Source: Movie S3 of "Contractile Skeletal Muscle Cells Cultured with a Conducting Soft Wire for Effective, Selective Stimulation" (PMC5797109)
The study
The authors grow mouse C2C12 myotubes in a collagen/Matrigel gel around a soft, twisted wire of conducting polymer and polyurethane (PEDOT/PU), about 190 µm thick. The whole bundle is about 500 µm across. They test the wire as an internal stimulating electrode, with a carbon counter electrode at one side of the dish.

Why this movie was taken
It belongs to tests of different pulse amplitudes and durations on the myotubes. After 3 days of growth, 7 days of differentiation and overnight electrical pre-exercise, a bundle was loaded with the calcium indicator Fluo-4 AM (green, brighter when intracellular calcium rises; excitation 488 nm, emission 530 nm). The stated stimulus is constant current pulses from the internal wire: 1 mA, 1 ms, 1 µC, 1 Hz. Single panel, bundle running left to right. No clock, scale bar or pulse marker is visible in the frames supplied; frame interval and pulse onset are not stated.

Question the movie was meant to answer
Do the labelled cells show any change in calcium signal or any movement during stimulation, and if so, which cells and with what timing?

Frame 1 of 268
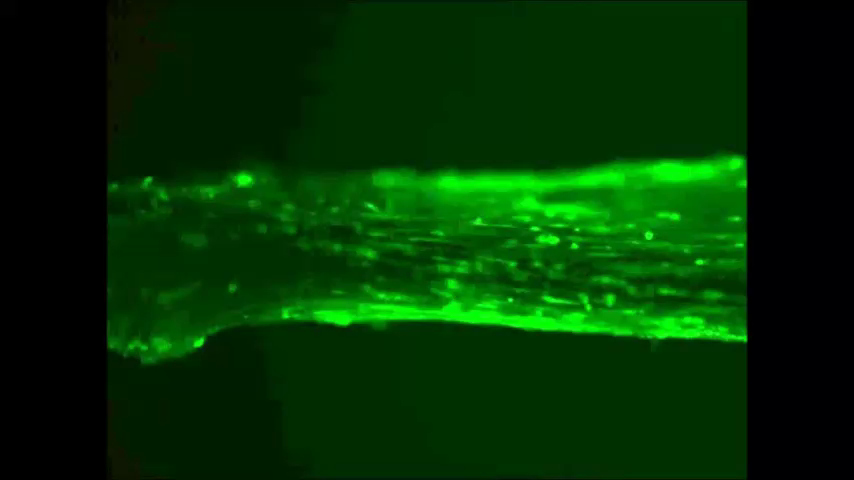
This bundle is a small engineered muscle: C2C12 myoblasts have fused into multinucleate myotubes in a collagen/Matrigel gel around a conducting-polymer wire. In skeletal muscle, membrane depolarization spreads into the T-tubules, where voltage sensors (Cav1.1) open ryanodine receptors. The sarcoplasmic reticulum then releases calcium, which binds troponin and lets myosin pull on actin, before SERCA pumps the calcium back. Fluo-4 reports the calcium step, and tissue displacement would report contraction. The experiment asks whether 1 ms pulses from the wire depolarize these myotubes enough to trigger either. Paced cells should brighten together about once per second, whereas spontaneous activity would follow its own timing.

Here the cells are loaded, and many form thin streaks parallel to the bundle axis, as expected of aligned myotubes. Scattered round, bright cells are probably unfused myoblasts or damaged cells with high calcium. The strongest signal lies along both margins, probably because cells are dense there or seen edge-on through more depth; the dimmer core may partly reflect the opaque wire. Fluo-4 brightness also depends on dye loading and cell thickness, so one frame cannot separate resting from activated cells. This is the reference for later changes, though not a proven pre-stimulus baseline.

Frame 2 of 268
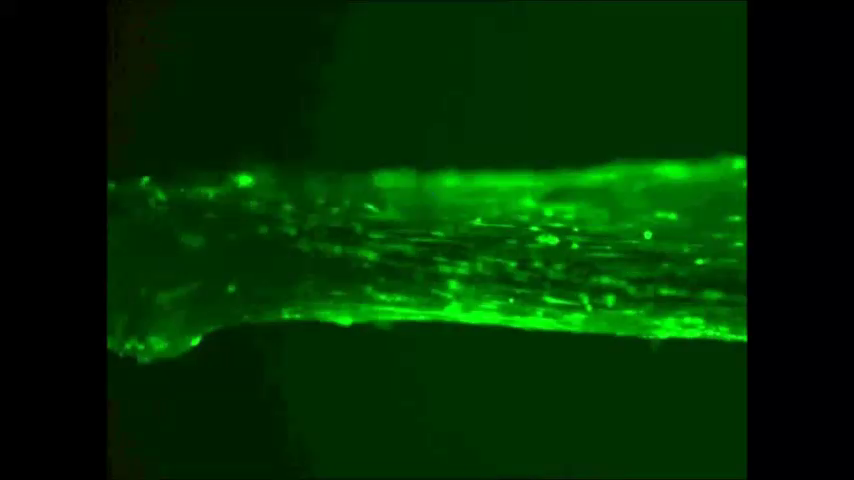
Myotubes along both margins, and in the sheet just inside the upper one, are probably clearing a calcium load: their Fluo-4 signal drops in one frame step, most clearly toward the thicker end of the bundle. The round cells, including the ring-shaped one, change much less. A selective loss like this argues against bleaching or a lamp change and fits the falling phase of a calcium transient, with SERCA pumping calcium back into the sarcoplasmic reticulum. It also suggests that the round cells are not taking part.

Cells on both edges of the narrow end slide outward along the axis in the same step, by about 2% of the bundle's width and roughly three times as far as the ring-shaped cell. That is what relaxation after a twitch would look like, as myosin lets go. The first frame therefore probably caught some myotubes already active and the tissue already shortened, so the bright margins were not only cell density or depth. The rise was not seen, so neither pacing nor spontaneous firing is established.

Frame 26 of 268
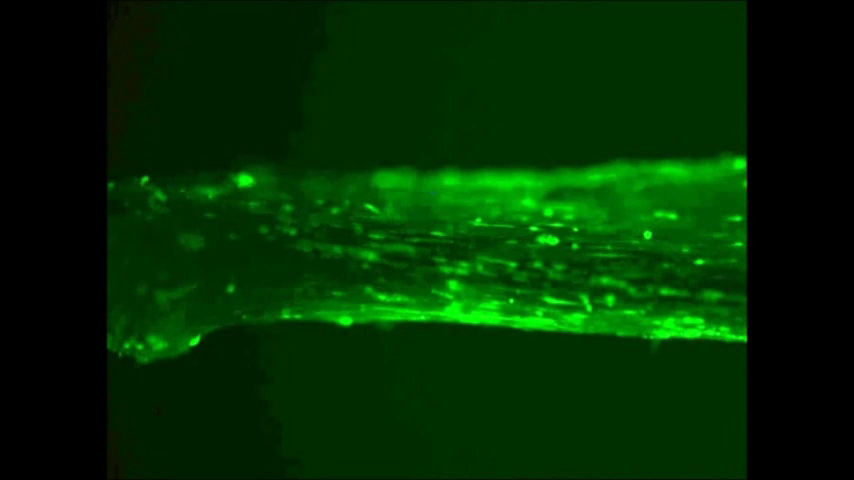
The myotubes finish clearing their calcium and enter a quiet phase. Along both margins and in the sheet inside the upper one, Fluo-4 falls a little further by frame 5, then holds nearly steady to 26, with no coordinated rise. Cells at the narrow end complete the last of their outward slide over the same few frames and then keep their spacing, so the tissue is relaxed. A slight brightening near frame 18 affects round cells and myotubes alike, so it is more likely video compression than new calcium.

This plateau probably reflects resting calcium, with leak from the sarcoplasmic reticulum balanced by SERCA uptake. Bright cells that stay bright tell us about dye load, thickness or chronically high calcium, not activation. Without the frame interval or pulse times, the calm could be a gap between pulses, a time before further stimulation, or pulses too weak to recruit these cells.

The short tail after the drop into frame 2, in both calcium signal and position, supports my earlier reading of a real transient ending there.

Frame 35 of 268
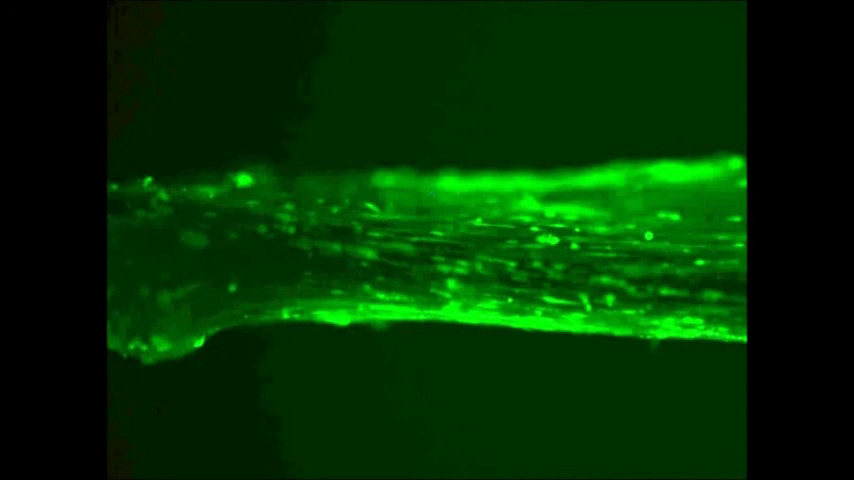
Myotubes along both margins, and in the sheet inside the upper one, release calcium together: Fluo-4 is steady through frame 29, jumps at frame 30 and is still high at 35, roughly 20–40% above rest. Such an abrupt rise fits depolarization opening sarcoplasmic reticulum release channels, and its persistence suggests that SERCA has not yet caught up, though the frame interval is unknown and the picture renews only about every four frames. The ring-shaped cell and other round cells mostly brighten less than the tissue around them, so a lamp change is unlikely.

Cells on both edges of the narrow end move inward along the axis in the same step, three to four times as far as the ring-shaped cell, so the tissue there shortens, probably as myosin engages. This reverses the movement into frame 2 and supports a real transient having ended there.

Both margins rising together suggests a shared trigger, probably a pulse, but one event cannot show 1 Hz pacing. The core gains less light overall, yet long axial streaks within it, including a blurred deep one toward the thick end, brighten by about a third, so some core myotubes respond too.

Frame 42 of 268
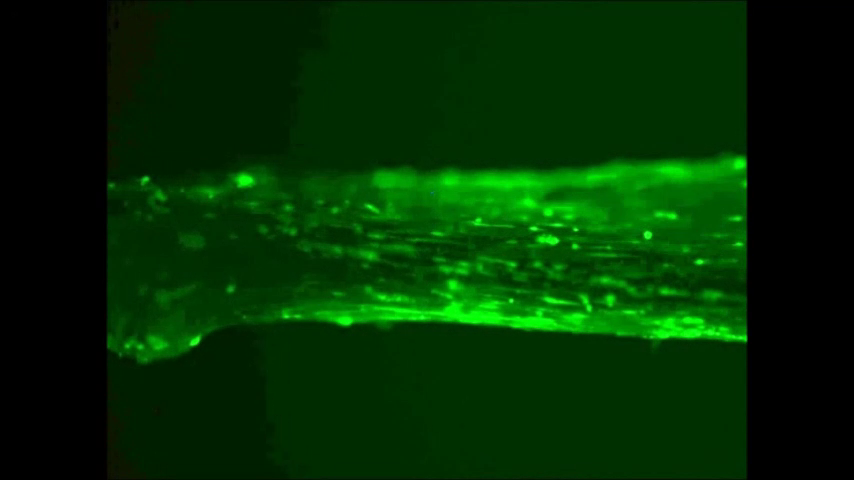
The margin myotubes are now clearing the calcium they released, and the bundle relaxes with them. Fluo-4 falls in steps from frame 35 through 39 to 42 along the upper margin, in the sheet just inside it and along the lower margin near the narrow end. The lower margin dims less toward its middle, where its brightest parts look saturated. The ring-shaped cell and its round neighbours change much less, so bleaching or a lamp change is unlikely. A fast rise and slower decay fit brief sarcoplasmic reticulum release followed by SERCA uptake.

Cells at the narrow end slide back outward along the axis, reversing the earlier shortening. By frame 39 about a quarter of the shift remains, against nearly half of the Fluo-4 rise. Calcium may drop below what myosin needs before the dye lets go; the related high-affinity dye fluo-3 outlasts the free calcium pulse in frog muscle [PMC5030304]. A non-linear link between calcium and shortening would look much the same.

This fall comes about 36 frames after the matching fall into frame 2. Pacing still needs another regularly timed event.

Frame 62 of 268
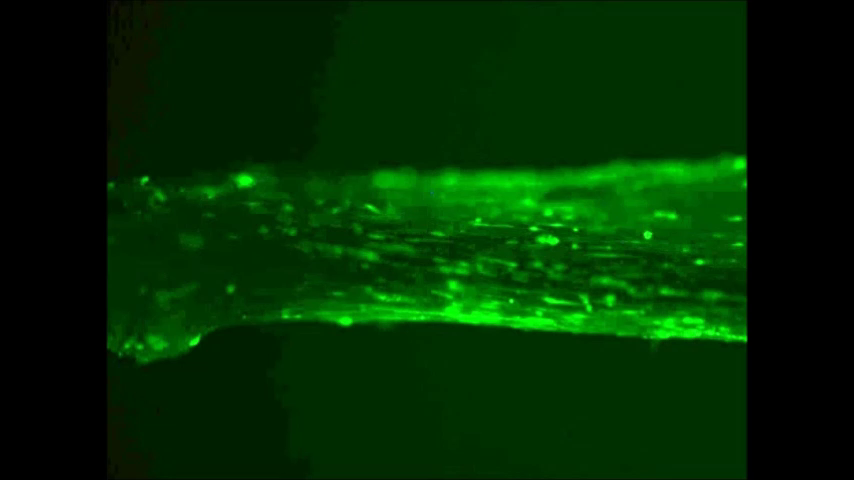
The margin myotubes finish clearing their calcium and settle toward rest, with no new release visible. Fluo-4 along both margins and in the sheet just inside the upper one fades a little further, mostly early in the interval, then levels off; the lower margin near the narrow end loses at least as much as the upper. The ring-shaped cell fades by only a few percent. This slowing tail fits SERCA uptake losing pace as cytosolic calcium nears the resting level, probably stretched by calcium leaving the high-affinity dye. A little bleaching could add to it. Faint streaks lost toward the narrow end are probably compression rather than calcium loss.

Cells there keep their spacing from the rest of the tissue, so the bundle stays relaxed while the dye signal finishes falling. This supports relaxation being nearly complete by frame 42.

About 30 frames have now passed since the rise without a second one. If the first frame did catch an earlier response, the two falls, near frames 2 and 38, would put the next rise near frame 66, so its absence so far says nothing against pacing.

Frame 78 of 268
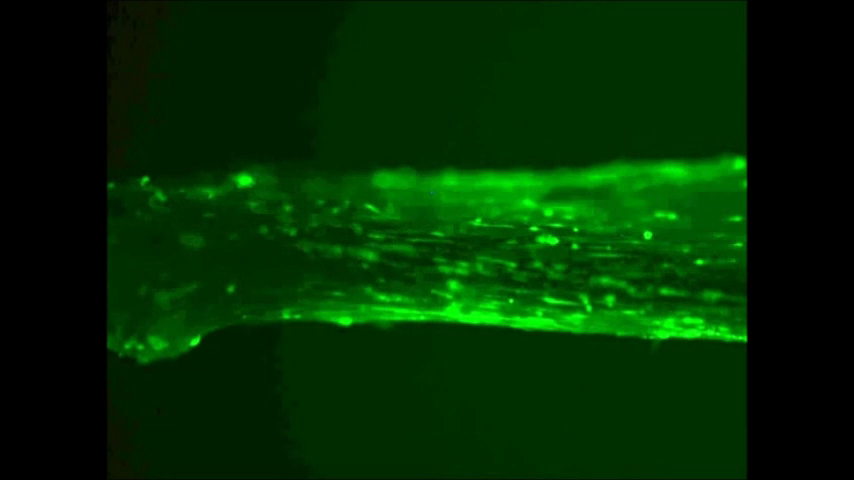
The margin myotubes fire a second shared calcium transient and are already clearing it. Fluo-4 is flat through frame 65, jumps at 66, is strongest around 70 to 73, then fades at 74 and 78 along both margins and in the sheet inside the upper one. The ring-shaped cell and its round neighbours change much less, so the same myotubes have been recruited again, with enough calcium back in the sarcoplasmic reticulum for another release, as large as the first.

Cells at the narrow end shift inward as far as before, furthest around frame 70, and are nearly back by 78, while the ring-shaped cell moves about a quarter as far. That fits a brief twitch. Relaxation again runs slightly ahead of the dye's decay.

The two rises are about 36 frames apart, the same spacing as the falls near frames 2 and 38. This would match 1 Hz pacing if the movie runs near 36 frames per second, but that rate is unstated. Three regular events cannot exclude spontaneous rhythm; another rise near frame 102 would strengthen the case for pacing.

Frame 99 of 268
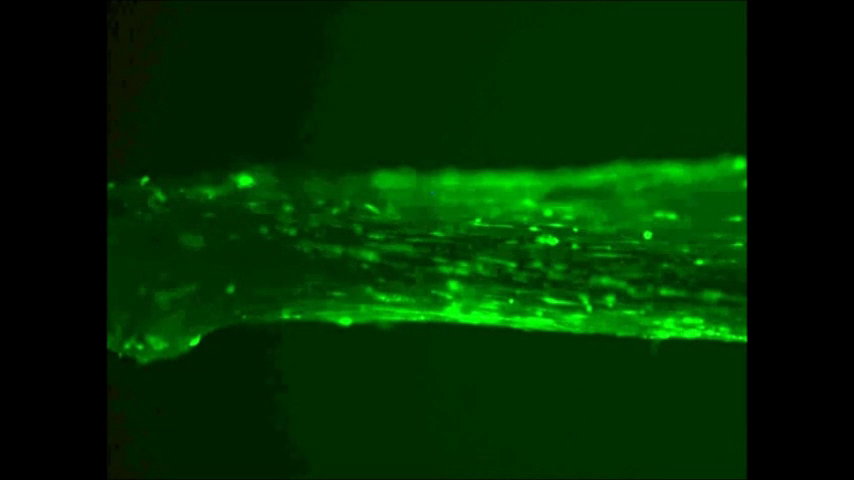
The margin myotubes finish clearing their second calcium load and return to rest, with no third release yet. Fluo-4 along both margins and in the sheet just inside the upper one fades by a few percent more, mostly by about frame 85 to 89, then stays nearly level to 99. The axial streaks and the ring-shaped cell change less. This repeats the slowing tail after the first transient, as expected if SERCA uptake slows as calcium nears its resting level, with dye unbinding probably stretching the end.

Cells at the narrow end hold their position, so the bundle stays relaxed while the last of the signal fades. Both calcium signal and position were already within about a tenth of rest at frame 78, so this stretch does not show which recovers first.

Myotubes that stay silent between two sharp rises fit triggered twitches better than continuous, asynchronous activity, but a regular spontaneous rhythm would look the same. The predicted third rise, near frame 102, is not due yet, so this quiet neither supports nor weakens pacing.

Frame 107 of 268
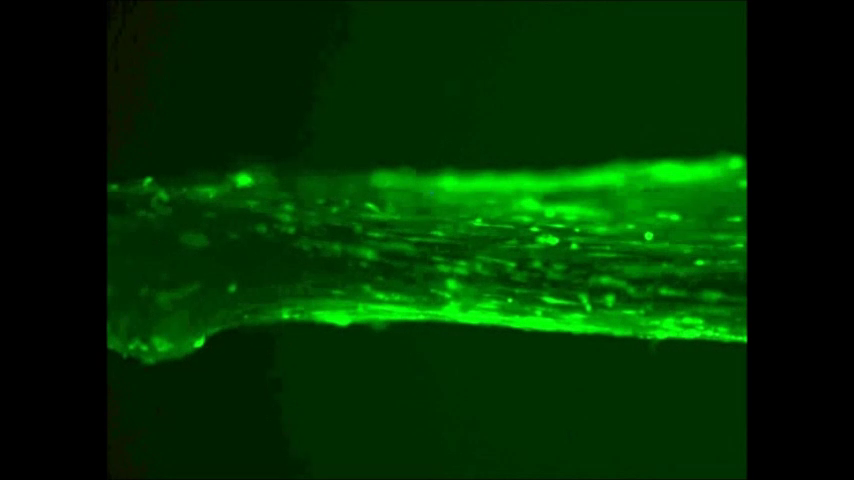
The margin myotubes fire a third shared calcium transient, on the schedule the first two predicted. Fluo-4 is flat through frame 102, higher by 103 and higher still at 107 along both margins and in the sheet inside the upper one. The ring-shaped cell brightens less than the tissue around it, so the same myotubes have again refilled their stores and released calcium. The half-way level at 103 probably means that this picture caught the response partway, because the narrow end has also moved only about a third of its full distance then.

Several cells at the narrow end complete their inward shift by 107, as far as in the earlier twitches, while the ring-shaped cell moves less. The tissue is therefore shortening again.

Three rises about 36 frames apart strengthen the case for pacing, although a regular spontaneous rhythm remains possible without pulse times. The next is due near frame 138. The same rhythm counted backward puts a fall near frame 2, so the drop seen there now looks like the end of an earlier response in the series.

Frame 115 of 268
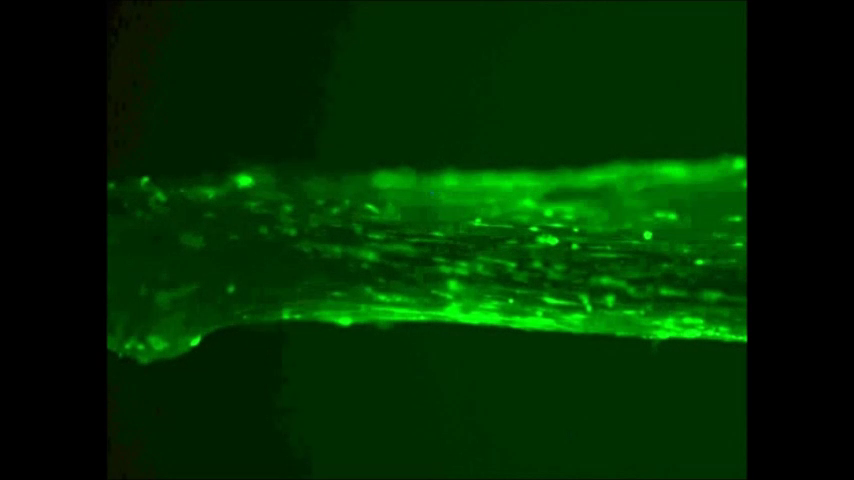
The margin myotubes have passed the peak of their third transient and are pumping the calcium back. Fluo-4 holds through frame 110, is lower along the upper margin and in the sheet inside it by 111, and drops clearly by 115. The ring-shaped cell and its round neighbours change much less, so this is still selective clearance. The fade again starts about eight frames after the rise is first seen, as in both earlier transients, so release and SERCA uptake repeat without obvious slowing.

The lower margin dims along with the upper, most strongly near the narrow end, supporting a shared response of both margins. Signal between the axial streaks also falls, from deeper responding myotubes and probably some light scattered from the margins, with some loss of faint detail to compression.

Several cells at the narrow end slide back outward along the axis while the ring-shaped cell moves much less, so the tissue is relaxing from another small twitch. The next rise, expected near frame 138, remains the test of the rhythm.

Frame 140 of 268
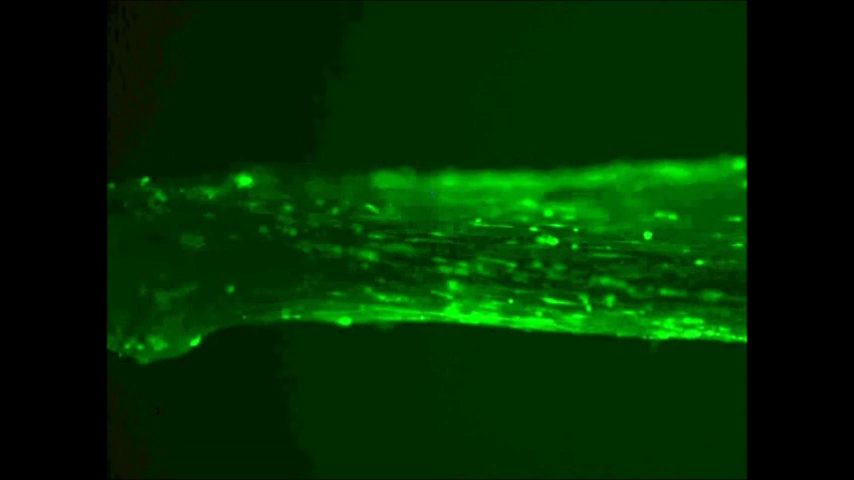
The margin myotubes fire a fourth shared calcium transient, close to its predicted time. They first finish clearing the third load: Fluo-4 along the upper margin and in the sheet inside it fades a little more until about frame 123, then stays nearly level through 136. By 140 both areas are brighter again, with a smaller gain along the lower margin, where the brightest cells may be saturated. The ring-shaped cell and its round neighbours change little, so the rise is again selective.

Four rises about 36 frames apart, each after a quiet gap, show that these myotubes reload their sarcoplasmic reticulum and release calcium without missing a beat. Such regularity makes external pacing the likeliest explanation, though without pulse times a steady spontaneous rhythm is not excluded.

Cells at the narrow end show no clear inward shift yet, so this frame shows calcium release but cannot confirm another twitch. Shortening may be too small to see or not yet at its peak.

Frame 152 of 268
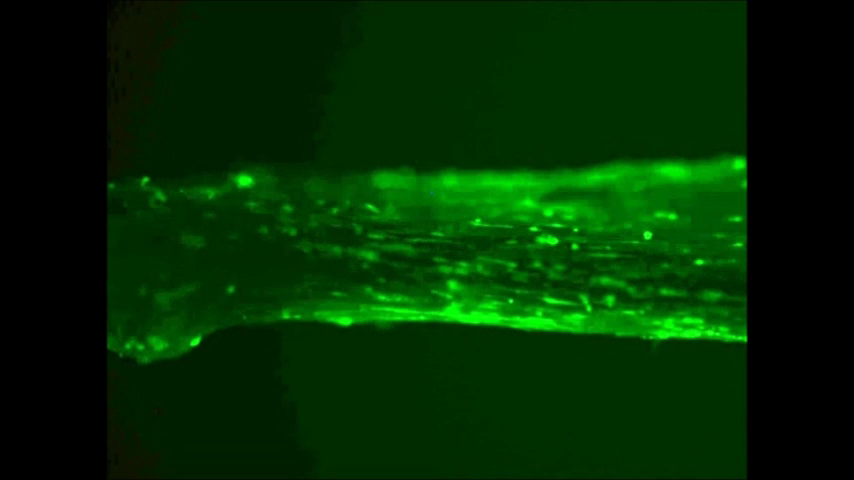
The margin myotubes complete the release that had only begun at frame 140 and then start pumping the calcium back. Fluo-4 climbs strongly by frame 143 along the upper margin and in the sheet just inside it, eases at 148 and drops clearly by 152. The lower margin also gains signal by 144, so its cells are responding and not all were saturated. Signal between the axial streaks rises and falls with the margins, from deeper myotubes and probably scattered light, while the ring-shaped cell changes much less.

The bundle twitches fully: cells on both edges of the narrow end move inward by frame 143, as far as in the earlier transients, stay there through 151 and are nearly back at 152. Calcium release is therefore still coupled to shortening in this fourth cycle.

The clear drop comes about 37 frames after the matching drop in the third transient, so clearance repeats on the same schedule as release. This suggests that SERCA still empties the cytosol in time for each cycle, with no visible fatigue. The next rise is due between about frames 175 and 180.

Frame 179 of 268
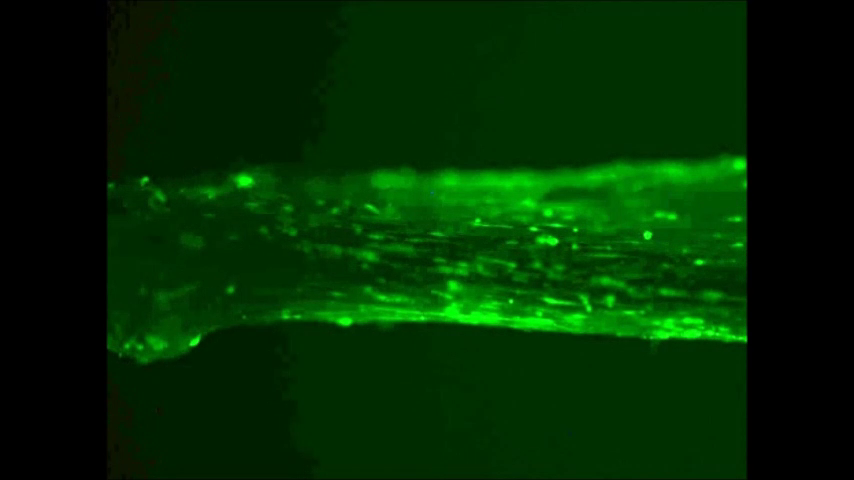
The margin myotubes finish clearing their fourth calcium load and settle toward rest, and the fifth release is not evident by frame 179. Fluo-4 along both margins and in the sheet just inside the upper one fades further, mostly by about frame 161, then stays nearly level. The ring-shaped cell and its round neighbours fade less, so SERCA uptake in the responding cells still explains the decline better than bleaching.

Cells at the narrow end return to their resting spacing, with no inward shift to suggest a new twitch.

The earlier full responses, seen at about frames 34, 70, 107 and 143, are 36 to 37 frames apart and put the next one near frame 180. It is therefore not yet late. The first picture of each response has also caught it at an earlier stage than the last, down to about a fifth of the way up at 140. That is what a steady rhythm slightly longer than nine picture updates would give, and it would place the fifth onset on the next update. Complete calcium clearance leaves the myotubes ready to respond; a rise within the next few frames would preserve the rhythm, whereas continued quiet would mean a missed beat.

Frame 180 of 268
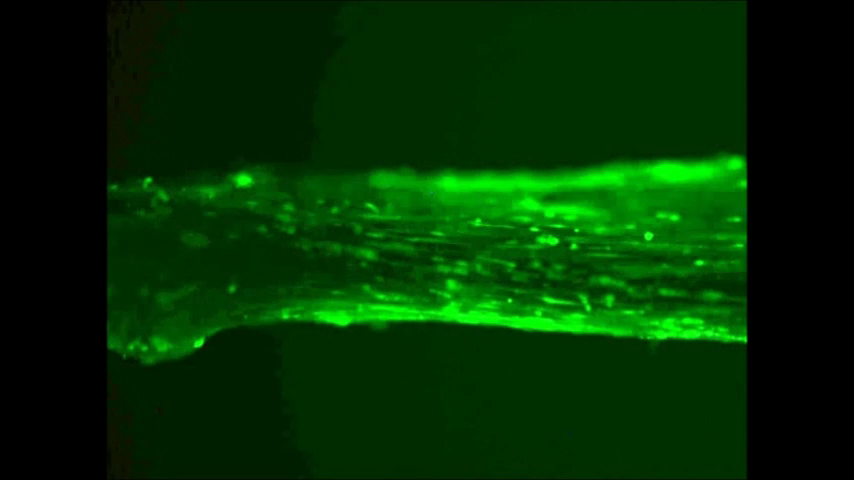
The margin myotubes fire their fifth shared calcium transient, and the bundle twitches with it. Fluo-4 jumps between 179 and 180 along the upper margin, in the sheet just inside it and along the lower margin, with a smaller gain in light between the axial streaks. The ring-shaped cell and its round neighbours change much less, so the same myotubes have again released calcium from the sarcoplasmic reticulum.

Several cells at both edges of the narrow end shift inward along the axis in the same step, while the ring-shaped cell moves about a quarter as far. The shortening matches that of the earlier twitches, as expected if calcium engages myosin equally each time.

This rules out the missed beat I considered at 179. The full response comes 37 frames after the fourth was full, so the release is on time, and this picture simply caught it already complete. Its rise above rest is also as large as before, so neither calcium release nor shortening shows fatigue. A sixth full response would be due near frame 216.

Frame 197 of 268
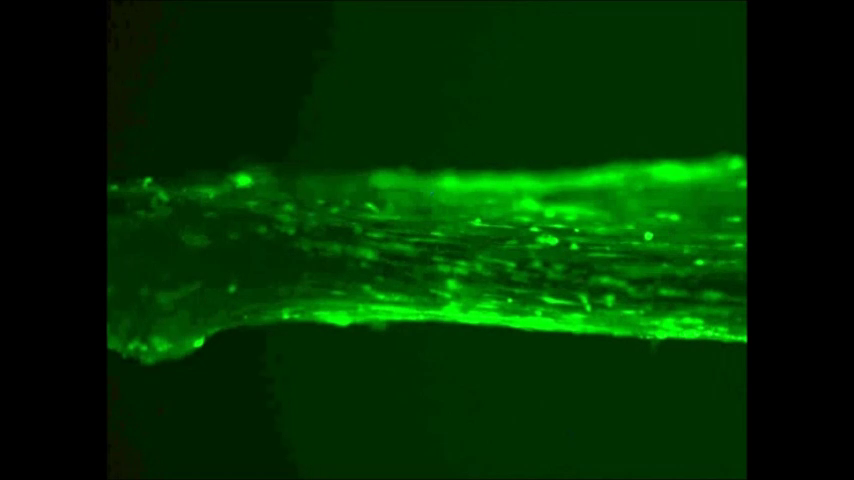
The margin myotubes hold their fifth response: Fluo-4 along both margins, in the sheet inside the upper one and in the deeper streaks stays near its peak from frame 180 through 195 and eases only slightly at 196. Cells at the narrow end stay shifted inward for just as long, moving back only a little at 196, so the tissue also stays shortened. The ring-shaped cell keeps its shifted position too.

This is unlike the earlier transients, in which the calcium signal and the shortening both fell clearly within about eight to twelve frames of the rise. A sustained plateau could mean that release continued, for instance from a repeated pulse, or that SERCA was briefly overwhelmed. However, calcium signal and position stop changing together, and their slight easing at 196 looks just like the first step down after earlier peaks. The likelier reading is therefore that the movie repeated its peak picture for about 12 frames while the muscle went through an ordinary twitch. On either reading, no new release has begun by 197.

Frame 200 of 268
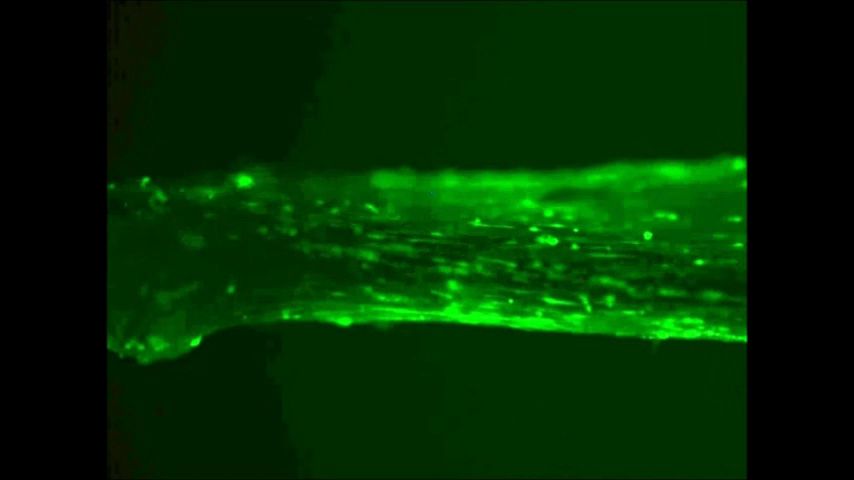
The margin myotubes now show most of their recovery from the fifth transient, in calcium and in length. Between 197 and 200, Fluo-4 drops sharply along both margins and in the sheet just inside the upper one, to about a fifth of its rise. The ring-shaped cell and its round neighbours change much less, so calcium clearance in the responding cells, with SERCA as the likely main pump, still fits better than bleaching or lamp dimming.

Cells on both edges of the narrow end slide outward along the axis in the same step, recovering most of the distance moved at 180, as expected if myosin has let go after that twitch.

The steps from 196 to 200 match those from 148 to 152 in the fourth transient, so the decay itself looks ordinary. Only the plateau before it was longer, by about 12 frames. That favours a repeated peak picture over slowed calcium uptake, which should have stretched the decay as well. If so, the next rise should come about 28 frames after this fall, as in the earlier cycles, near frame 229.

